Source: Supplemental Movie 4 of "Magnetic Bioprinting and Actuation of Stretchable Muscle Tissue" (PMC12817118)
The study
The authors load muscle precursor cells (mouse C2C12 or human iPS-derived myoblasts) with iron oxide nanoparticles, gather them with magnetic micropatterns into scaffold-free wrench-shaped tissues, clip the two ends onto facing magnetized needles, and culture them in differentiation medium, with or without stretching.

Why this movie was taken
It is part of the basic description of tissues made from the first human iPS-derived myoblast line (M-hiPSC 1), cultured on the needles for about 6 days; the exact age is not printed, and the tissue is probably non-stretched. It appears to be transmitted-light imaging with no fluorescent marker. Single panel: a close-up of the tissue's central fiber (dark horizontal band), with strands of peripheral cells alongside; the needles are out of view. No electrical or chemical stimulus is described. The printed clock runs from 0.0 to 38.2 s over 192 frames (about 0.2 s per frame). Scale bar 100 µm.

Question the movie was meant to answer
What, if anything, does the unstimulated tissue do during the recording, and if something changes, where and when?

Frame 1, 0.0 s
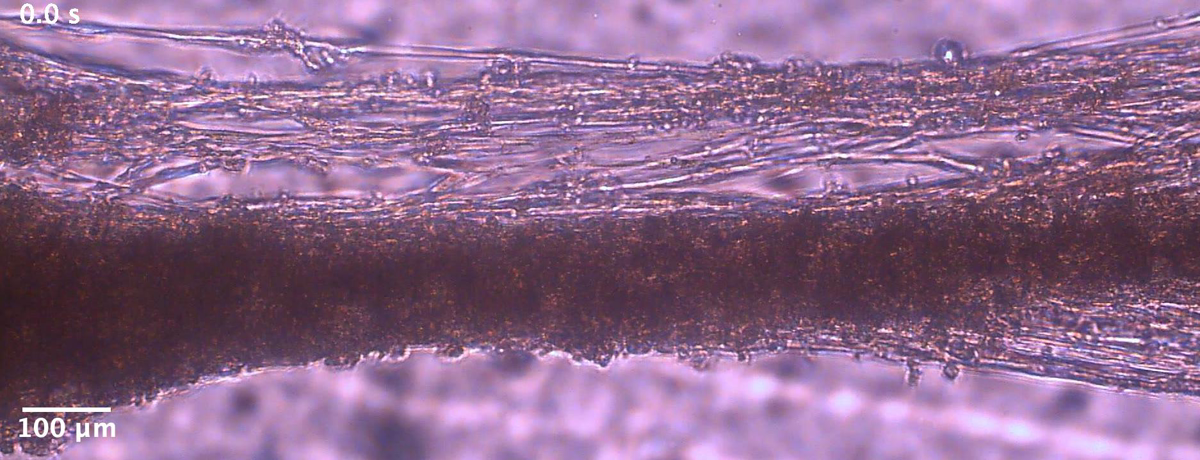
This tissue is a scaffold-free bundle of human iPS-derived myoblasts held between two needles, and it is probably under the tension its own cells generate. Its dense central fiber transmits little light because it is thick and its cells carry iron oxide. Beside it, thinner strands of elongated cells run mostly along the needle-to-needle axis, separated by lens-shaped gaps and joined by oblique branches. The straight outer strands and the inward-curving free edge of the core fit a tissue pulling against fixed ends, although printed shape and compaction could contribute. Rounded cells on the strands may be unfused, dying or loosely attached.

In differentiation medium, myoblasts normally leave the cell cycle, fuse into multinucleated myotubes and assemble sarcomeres. Depolarization then makes the sarcoplasmic reticulum release calcium, freeing actin for myosin to pull on, and cultured myotubes can fire this way without a nerve. The long peripheral profiles could be myotubes, but neither fusion nor striations can be resolved here.

With no stimulus described, the recording tests whether any cells have matured enough to contract spontaneously. A twitch should shorten a strand and drag its neighbours within a fraction of a second, then relax; drift would carry everything together. This single frame establishes only the starting position, not whether the tissue is quiescent.

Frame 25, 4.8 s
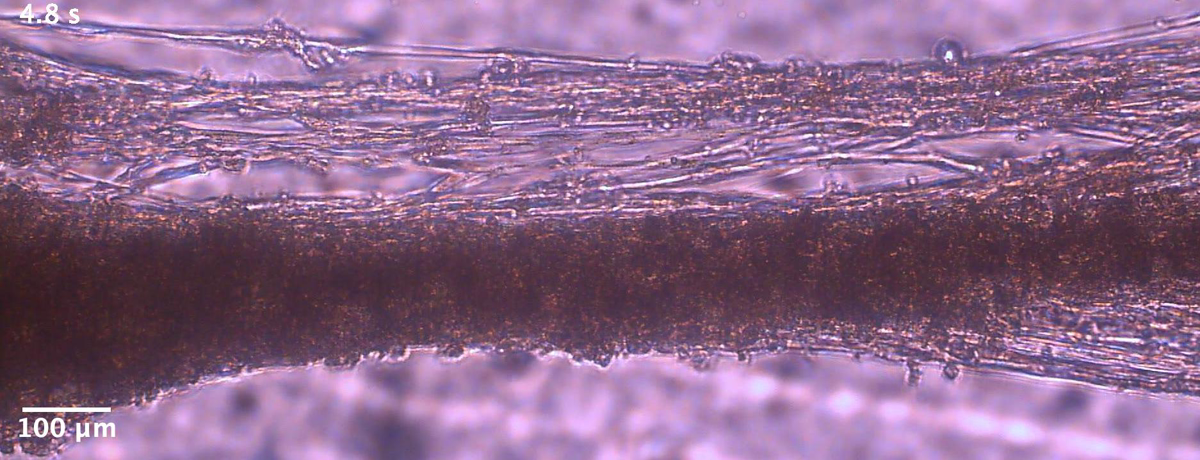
A group of cells in the middle of the peripheral strands is contracting spontaneously, about once a second. The strands jerk toward the core by a little over 1 µm within 0.2 to 0.4 s, then recoil over about 0.6 s, with beats peaking near 0.0, 1.0, 2.2, 3.2 and 4.2 s. Roughly half a millimetre of strand takes part. Cells on both sides are pulled toward the beating site along the bundle axis, so the strand is shortening there; drift or a focus change would not draw its two sides together.

The fast rise and slower return fit myotubes that fire without a nerve, release stored calcium, shorten their sarcomeres and pump the calcium back. Other human stem-cell-derived muscle bundles also begin to contract spontaneously (PMC5760720). Calcium and voltage are not visible here, so that chain is inferred.

The core shows no matching movement. Its bulk may be quiet, or too stiff and opaque to reveal small contractions. At least some peripheral cells must already be contractile.

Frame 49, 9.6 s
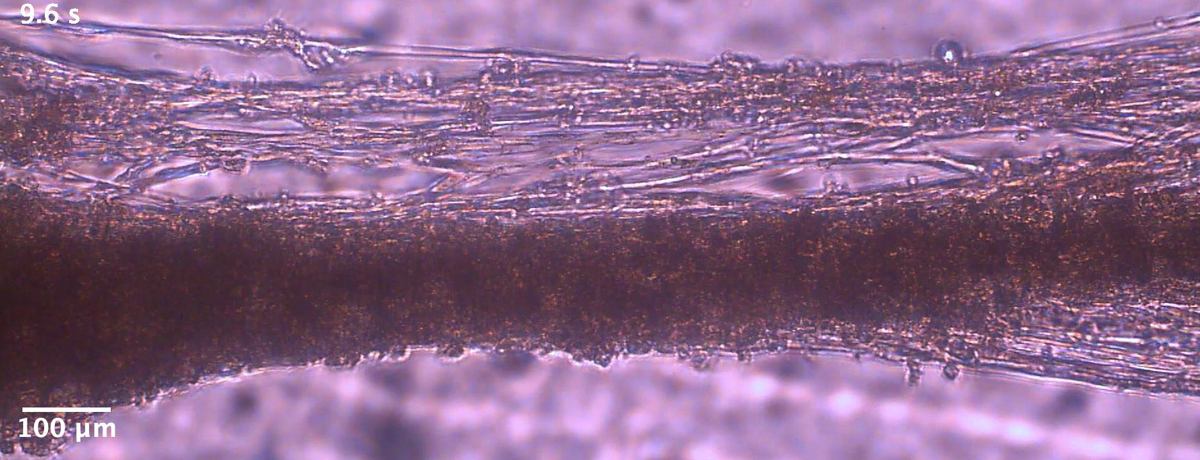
The same myotubes in the middle of the peripheral strands keep beating, with contractions near 5.4, 6.0, 7.0, 8.2 and 9.2 s. The beats at 5.4 and 6.0 s run together with only partial relaxation between them, as if the cells fired again before they had fully relaxed; the others are about 1.0 to 1.2 s apart. Each still pulls the strand a little over 1 µm toward the core and lets it return, so the cells are relaxing and not building up a contracture.

The repeat makes a pacemaker-like, self-generated rhythm likely. Immature myotubes can do this when their membrane drifts back to threshold after each action potential, although the source of the rhythm cannot be seen.

Cells toward both ends of the strand layer follow with smaller movements, mostly below half a micrometre, along the bundle axis. They are probably being dragged through their attachments and not firing themselves. The core, and the cells that fan out from its free edge, do not beat with them, so this activity has not recruited the whole bundle.

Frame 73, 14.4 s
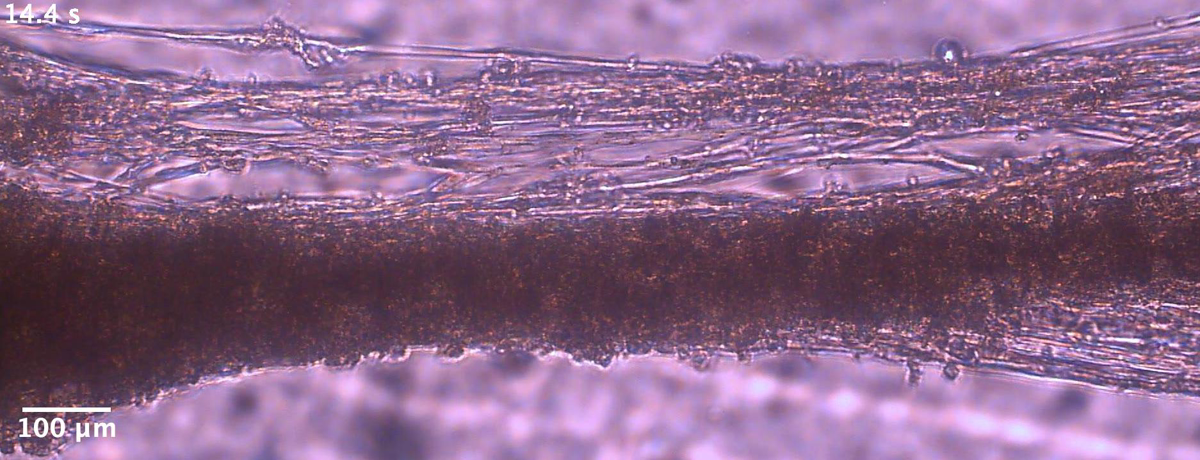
The mid-strand myotubes go on beating, near 10.4, 11.6, 12.6 and 13.6 s, and cells elsewhere now contract or are pulled on their own timing. At about 10.0 s the thin outermost strand, where it carries a clump of rounded cells, jumps by 1.5 to 2 µm toward its nearer end and the core, then creeps back over about 2 s. Just before 14.4 s the same strand is displaced again, this time away from the core by more than 1 µm.

At 12.6 s the cells where the strands converge on the core twitch separately. They snap about 1.4 µm away from the core, carrying the rounded cell in the neighbouring gap about 0.8 µm, and return by 13.0 s. That speed fits a single twitch; the slower outer-strand movements could be bursts of firing, or passive yielding to a pull from outside the view.

The 12.6 s twitch coincides with a mid-strand beat but earlier beats produced nothing there, so the two sites are probably not firing as one unit. The tissue seems to contain several independent contractile groups.

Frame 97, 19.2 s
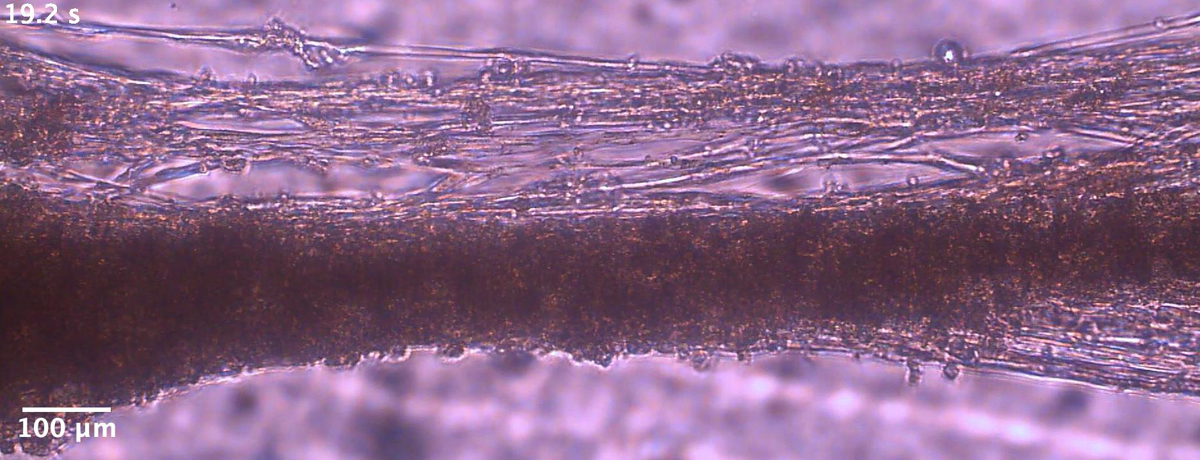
A strong single twitch runs through the inner strands at 15.2 s, while the mid-strand myotubes keep their own rhythm near 14.8, 16.0, 17.2 and 18.6 s. Over about 0.7 mm of the strands that converge on the core, cells move 1 to 2 µm toward it within one frame, hold at 15.4 s and are nearly back by 15.8 s. The gap narrows at its tip and the rounded cell in it is carried about 1.1 µm. The opaque core barely moves, so drift is excluded, and a coherent sideways pull is not what a focus change would give.

The rapid onset and recovery fit long myotubes firing once, releasing calcium, shortening and relaxing. The same cells moved away from the core in the earlier 12.6 s twitch, so different fibers probably pulled the two times.

The thin outermost strand stays displaced about 2 µm for roughly 2.5 s before returning, perhaps a longer burst. At 18.6 s the cells that splay from the core's free edge jerk 0.6 µm or more toward the middle of the bundle for a single frame. Contractile cells therefore lie on both sides of the core.

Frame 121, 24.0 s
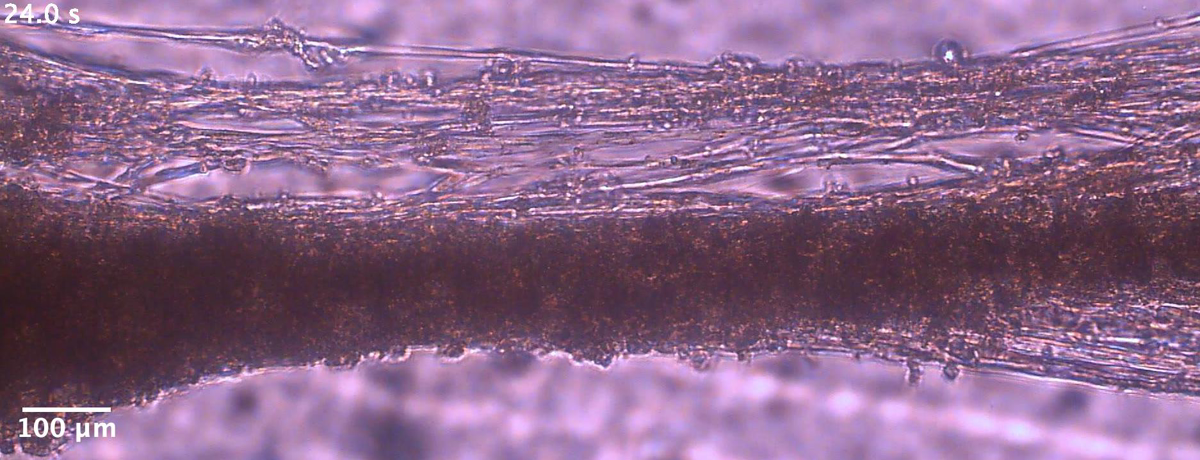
The mid-strand myotubes beat four more times, near 19.8, 21.0, 22.0 and 23.0 s, and then stop. The last beat is among the largest, about 1.5 µm, and it coincides with inner strands nearby shifting about 0.6 µm the other way, away from the core, so another group probably fired at the same moment. No further beat follows by 24.0 s, a pause roughly as long as one cycle.

The rhythm does not fade beforehand, which argues against the contractile machinery gradually tiring. An abrupt stop fits better with the membrane failing to reach threshold again, or with a change in load or input from neighbouring cells; none of these can be seen directly.

Elsewhere, the outermost strand is displaced by about 1 µm from about 21 s and recovers slowly by 24.0 s, and the cells splayed from the core's free edge make a small, slow movement of about 0.3 µm near 20.8 s. These are too gradual for a single twitch and may be slower contraction or passive pulling. The strand cells where they meet the core do not repeat their strong twitch.

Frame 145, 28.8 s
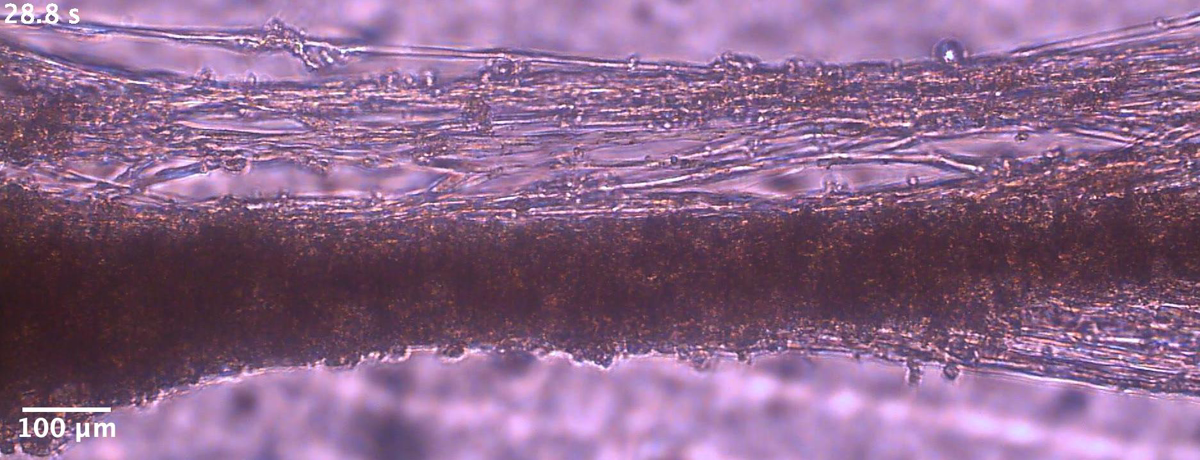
Rhythmic contraction has moved to new places: the mid-strand myotubes stay silent, while two other groups start to beat. One lies in the outer strands above the point where they converge on the core. It pulls the strand and the round body resting on it by 1 to 2 µm, near 24.4, 25.6, 26.6, 27.4 and 28.2 s, and its beats speed up from about 1.2 to 0.8 s apart.

The other lies at the opposite end, in the strands bordering the core. It jerks about 1 µm away from the core near 24.8, 25.8, 26.6, 27.4 and 28.4 s, usually for only one or two frames. The two rhythms are similar and sometimes coincide, but slip by up to 0.4 s, so they are probably not driven as one cell.

From 25.0 s the border of the gap and its rounded cell are also drawn up to about 1 µm and relax over 2 to 3 s, a slower contraction or a passive pull. Starting so soon after the first group stopped could mean that neighbours were electrically or mechanically released, but coincidence is equally possible.

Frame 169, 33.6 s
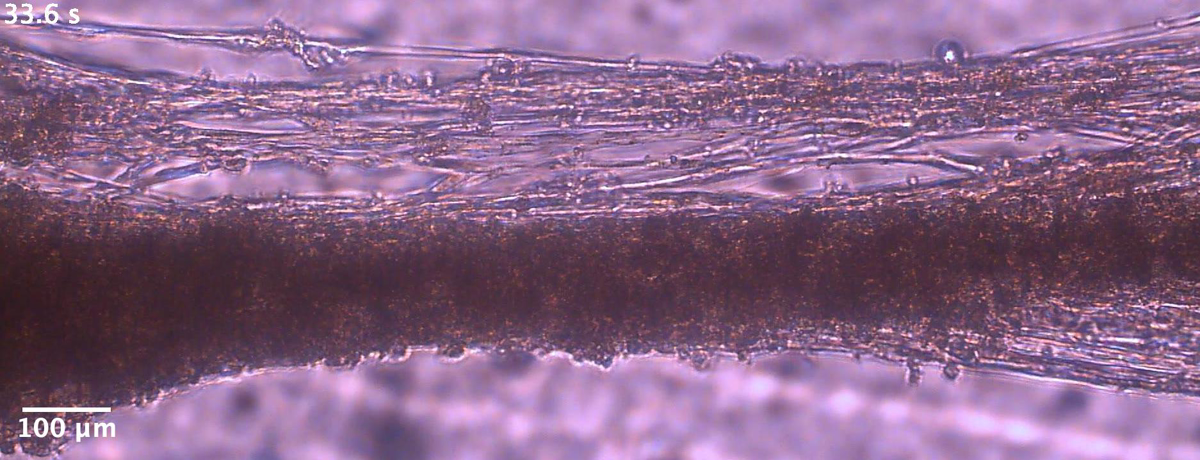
The outer-strand myotubes now keep a steady beat, with contractions near 29.0, 29.8, 30.6, 31.4, 32.2 and 33.0 s, about 0.8 s apart. Each pulls the strand and the round body on it by about 2 µm and lets it relax, so calcium is probably being cleared fully enough between beats to avoid a sustained contracture. Cells further along the strand follow the rhythm with smaller movements along the bundle axis, probably dragged mechanically.

The group at the opposite end, bordering the core, beats once more near 29.4 s and then falls silent after six beats in all. Its neighbour's rhythm goes on unchanged, which again points to groups that fire independently.

Between 29.2 and 29.8 s the gap border and its rounded cell shift 0.5 to 1 µm away from the core, the reverse of their slow pull a few seconds earlier, then return. The mid-strand site that beat first stays quiet. Activity is therefore intermittent at each site, even though some part of the tissue is nearly always contracting.

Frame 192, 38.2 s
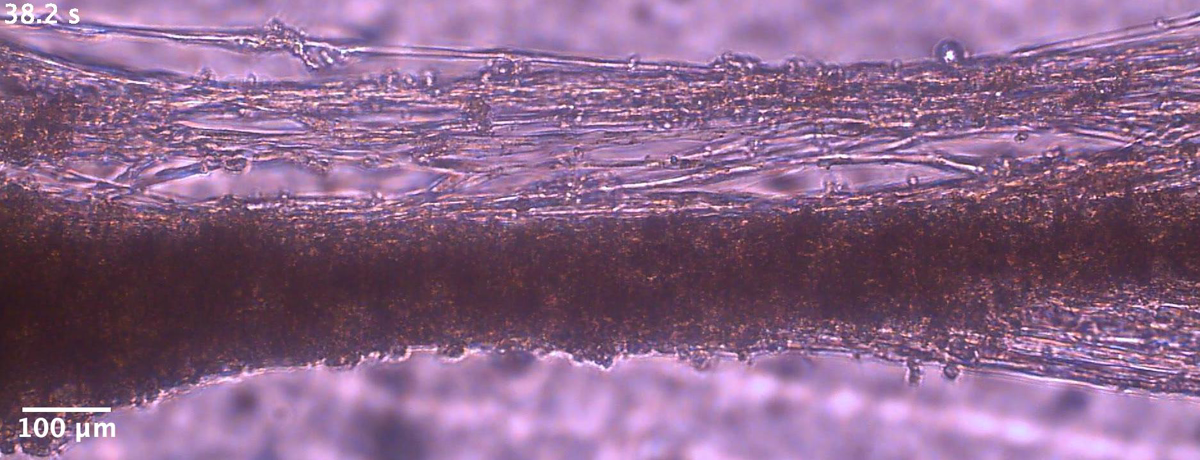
The outer-strand myotubes are still beating when the recording ends, near 33.8, 34.6, 35.4, 36.0, 36.6, 37.4 and 38.0 s. The intervals are now 0.6 to 0.8 s, slightly shorter than before, with each pull still about 1.5 to 2.5 µm, so the cells show no sign of fatigue. Cells further along the strand are tugged in time with them. Near 37.6 s an inner strand beside the core also shifts by about 0.6 µm, probably a separate contraction or pull.

The mid-strand and core-border groups that beat earlier stay silent. The core, and the cells splayed from its free edge, show no beat. Apart from cells caught in mid-beat, most of the bundle ends within about half a micrometre of where it began, so repeated twitching has produced no clear lasting shortening.

The unstimulated tissue is thus contractile, but as a patchwork: several small groups fire in turn, some rhythmically and some once. Calcium imaging would show whether the silent cells are immature or merely not firing, and whether the core takes part.

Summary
Human iPS-derived myoblasts form a bundle held between two needles, with a dense core that blocks light because it is thick and iron-loaded, and thinner branching strands beside it. In differentiation medium such cells normally fuse into myotubes. Depolarization then releases stored calcium, letting myosin shorten the sarcomeres, and calcium re-uptake relaxes them. Fusion and striations cannot be resolved here, but the contraction can.

Without a stimulus, small groups of cells twitch throughout the recording. Myotubes in the middle of the peripheral strands beat about 22 times from 0 to 23 s, roughly once every 1.0 to 1.2 s, pulling the strand a little over 1 µm toward the core and drawing in cells from both sides. They then stop. From 24.4 s the outer strands near the point of convergence with the core begin to beat, speeding up to every 0.6 to 0.8 s and continuing to the end; strands bordering the core at the other end beat six times from 24.8 to 29.4 s. Single twitches occur where the strands meet the core at 12.6 and 15.2 s, and in cells splayed from the core's free edge at 18.6 s. The outermost strand also makes slower shifts. The core shows no beat, and there is no clear lasting shortening.

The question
The movie answers this clearly: the unstimulated tissue contracts spontaneously, weakly and locally, by about 1 to 2 µm. Activity is present from the first seconds and changes place: the mid-strand rhythm until 23 s, then the outer-strand rhythm, with a shorter run at the core border and isolated twitches between. Rise within 0.2 to 0.4 s, relaxation within about a second, inward pull from both sides and an almost still core argue against drift or focus change. The movie does not show whole-bundle contraction, and cannot say whether cells inside the opaque core contract. Stillness at a site does not show immaturity, since groups that had been beating also fell silent.

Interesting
1. Different groups keep different rhythms and stop or start separately, while neighbours are only dragged along. This suggests mechanical coupling without bundle-wide electrical coupling. I am fairly confident of the separate timing, less so of the mechanism: cultured rat myotubes can be electrically linked, possibly through incomplete fusion (PMC5095645). Calcium imaging with a gap-junction blocker would test it.

2. The mid-strand rhythm stops abruptly at 23 s and two others begin within two seconds. Coincidence is possible, but the first group could have been loading or electrically influencing its neighbours. Longer recordings, or silencing one group with a laser cut, would show whether such switches recur.

3. The visible beats are all in the clearer peripheral strands, not the iron-rich core. Thin strands may simply be freer to move and easier to see, or the core's cells may be less mature through crowding or iron load. The contrast is clear; the cause is not. Calcium imaging in sections, with myosin heavy chain and Prussian blue staining, would separate these.

